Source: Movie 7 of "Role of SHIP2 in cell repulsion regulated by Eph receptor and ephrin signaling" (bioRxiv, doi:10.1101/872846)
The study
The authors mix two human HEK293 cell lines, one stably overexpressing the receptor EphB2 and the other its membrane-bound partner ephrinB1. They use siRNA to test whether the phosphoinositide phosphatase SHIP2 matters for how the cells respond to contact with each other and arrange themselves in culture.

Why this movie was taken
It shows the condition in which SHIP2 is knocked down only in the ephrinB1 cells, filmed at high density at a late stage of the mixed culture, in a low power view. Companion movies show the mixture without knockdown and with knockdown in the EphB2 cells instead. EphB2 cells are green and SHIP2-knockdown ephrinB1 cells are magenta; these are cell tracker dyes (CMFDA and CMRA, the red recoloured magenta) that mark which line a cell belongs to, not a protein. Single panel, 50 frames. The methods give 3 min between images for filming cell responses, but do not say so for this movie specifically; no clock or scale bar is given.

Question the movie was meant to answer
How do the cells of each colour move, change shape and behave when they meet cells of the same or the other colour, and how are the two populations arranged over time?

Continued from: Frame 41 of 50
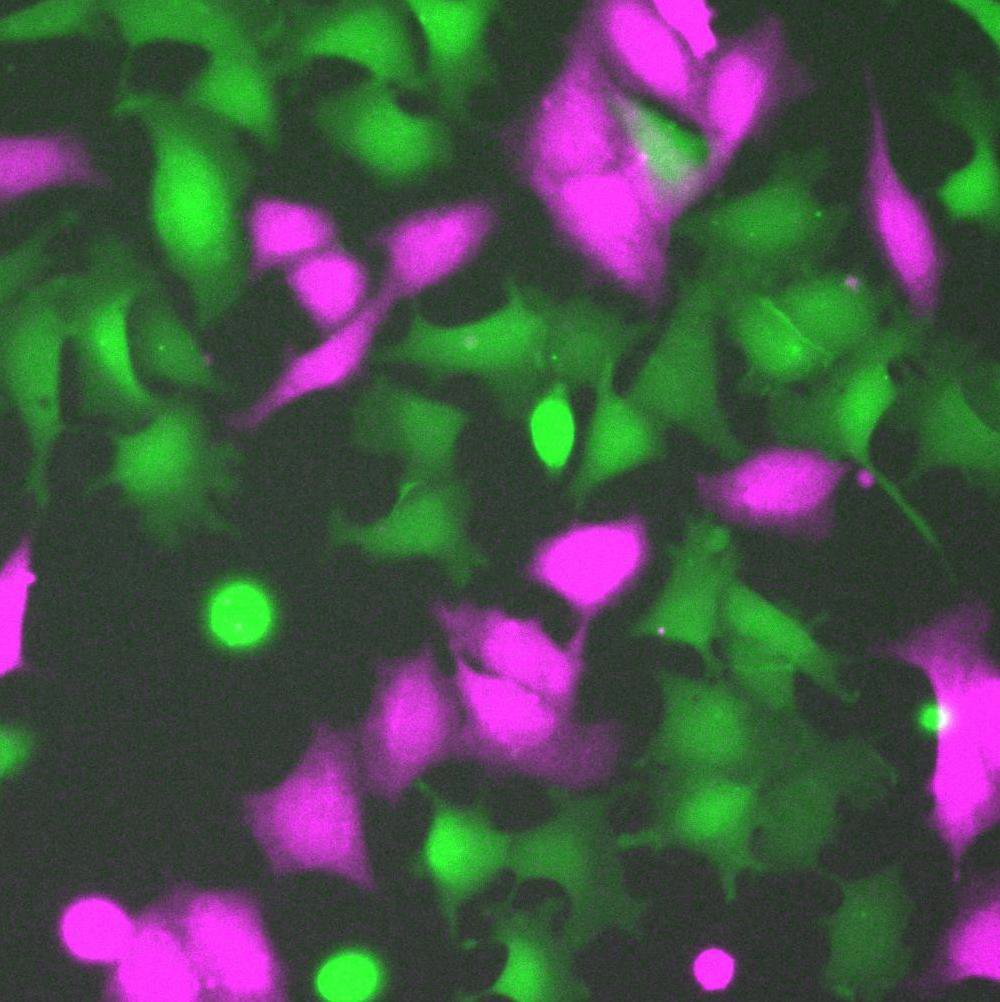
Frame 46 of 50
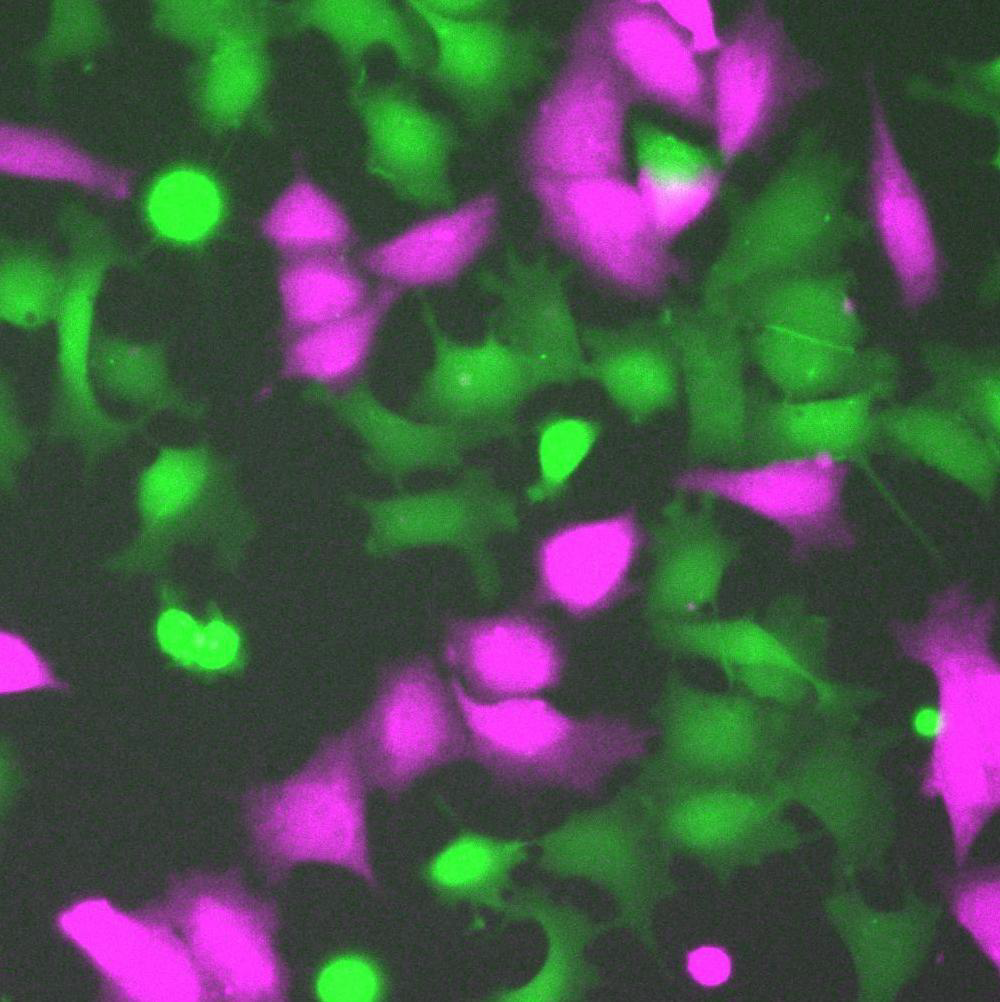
Division now explains much of the rounding. The isolated EphB2 sphere elongates and cleaves within two frames, about 12 frames after it rounded up, and its daughters start putting out small processes, so it was mitotic, not dying. The tall EphB2 cell beside the small ephrinB1 group contracts into a sphere just as fast as that cell rounded, leaving thin retraction fibres and a wide gap. This is probably mitotic entry, though repulsive collapse is possible so close to ephrinB1 cells. The ephrinB1 ball at its own cluster abruptly becomes long and angular, perhaps anaphase.

SHIP2-depleted cells are also contracting. The spindle-shaped ephrinB1 cell pulls its long tail in, shedding a fragment, and packs against its own kind. The last strand in the ephrinB1 chain snaps at about frame 45, and the second cell rounds up. No EphB2 cell lies between them, so tension overcoming adhesion fits, although an EphB2 process had touched this junction earlier.

The tethered EphB2 cell loses its grip on the chain by about frame 44, leaving a faint fibre, and turns toward an EphB2 neighbour. The trapped EphB2 cell draws back off the ephrinB1 cell it overlapped, roughly halving the shared area as its body becomes more compact.

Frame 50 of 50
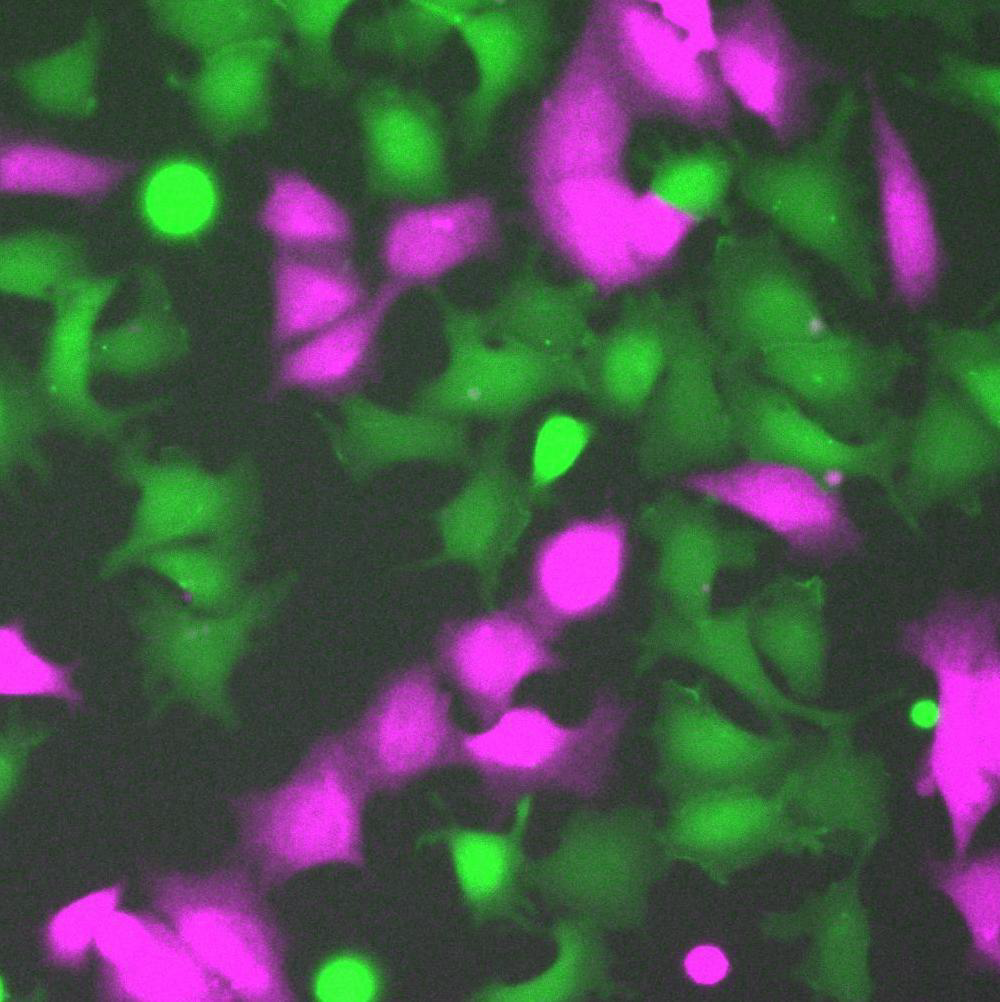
The ephrinB1 ring around the trapped EphB2 cell has opened, and the captive begins to leave. First the ephrinB1 cell on its right loses contact with the lower one and draws its end up. The EphB2 cell compacts and shifts part of its length into the breach toward its own kind, leaving fine spikes on its trailing side. It clears almost all its overlap with the lower ephrinB1 cell but keeps a straight, shared border. Release therefore fits loss of an ephrinB1–ephrinB1 junction plus EphB2 contraction; full separation has not happened, so repulsion alone is not shown.

Both EphB2 daughters flatten within three to four frames and settle under an EphB2 neighbour. The long, angular ephrinB1 cell appears to pinch off a rounded end that then respreads, supporting division.

The ephrinB1 chain repairs itself: the top cell and the rounded second cell rejoin through a broadening bridge, while the second cell's contact with the third narrows. EphB2 cells still reach toward the chain with slender processes. At the end the lines remain largely segregated, so SHIP2 loss in ephrinB1 cells does not visibly prevent separation. The EphB2 sphere has not divided, but too few frames remain to tell mitosis from another cause.

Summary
EphB2 and ephrinB1 are both anchored in cell membranes, so the two lines can signal to each other only by touch. Segregation is already partial at frame 1 and persists to frame 50, about 2.5 h if the 3 min interval applies. EphB2 cells do most of the withdrawing. By frame 8 they clear space around the enclosed ephrinB1 cell, by frame 15 their ring around it breaks, and by frame 26 their border with the ephrinB1 chain sharpens. This fits contractile forward signalling, but EphB2 cells also part far from any ephrinB1 cell, by ordinary migration or the weak EphB2–EphB2 repulsion known in these lines [PMC5550979].

SHIP2-depleted ephrinB1 cells move little but still protrude, retract, divide (frames 31–36) and cohere. Their chain loses its last strand at about frame 45 and is bridged again by frame 50. Four ephrinB1 cells gather into a small group by frame 41, partly through division. The trapped EphB2 cell starts round, spreads over an ephrinB1 neighbour from about frame 21, then contracts off it and shifts into the opened ring by frame 50, still touching one ephrinB1 cell. Mitosis accounts for some rounding in both lines.

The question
Largely answered. Like cells touch, spread along each other and re-form groups, though homotypic contacts also break. Where unlike cells meet, EphB2 cells usually retract, compact or turn aside (frames 8, 26, 41), while ephrinB1 cells mostly hold their position or retract locally. In the companion movie without knockdown, ephrinB1 cells shift a median of about 27 pixels in 10 frames; here they shift about 15, while EphB2 cells shift about 33 in both. So, comparing one movie of each and assuming equal frame intervals and magnification, SHIP2 loss roughly halves ephrinB1-cell movement and leaves EphB2-cell movement unchanged. In other work without SHIP2 knockdown, ephrinB1 cells also collapse in 85% of collisions that collapse the EphB2 cell, falling to 13% for a mutant lacking reverse signalling [PMC6546932]; the passive ephrinB1 cells here resemble that mutant, though a few do collapse. A few mixed contacts last several frames. The populations stay as ephrinB1 chains and clusters beside EphB2 sheets, with gaps between many of them (compare frames 1, 31 and 50). Separation therefore survives, driven mainly from the EphB2 side. The movie cannot confirm knockdown in each cell, tell slower migration from weaker repulsion of ephrinB1 cells, or resolve every touch.

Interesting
1. One EphB2 cell keeps a process against the ephrinB1 chain from about frame 21 and loses it at about frame 44. A second EphB2 process touches the chain's other flank from about frame 32 to 39. Slow removal of bound Eph–ephrin complexes could delay release. The long contacts are clear, the cause a guess. Test: tag both proteins, block endocytosis or cleavage, and compare contact lifetimes with and without SHIP2 knockdown.

2. A small EphB2-dyed sphere starts between two ephrinB1 cells, overlaps one of them from about frame 11 to 34, and sits at its edge from about frame 36. It could be a dead-cell remnant that the ephrinB1 cell crawls under or over, or a torn-off fragment engulfed and then released. I am confident it persists, unsure whether it was ever inside. Test: confocal stacks with membrane, death and lysosome markers.

3. One ephrinB1 cell can be followed as a sphere from frame 1 to 26 before it cleaves by frame 31. An EphB2 cell takes only about 12 frames from rounding to cleavage. Identity is certain, but a general delay from SHIP2 loss is unlikely: another depleted ephrinB1 cell rounds after frame 36 and probably divides by about frame 47. EphB2 contact, poor attachment or imaging stress could have held this one. Test: time mitosis with a histone marker in control and knockdown cells, alone and mixed.

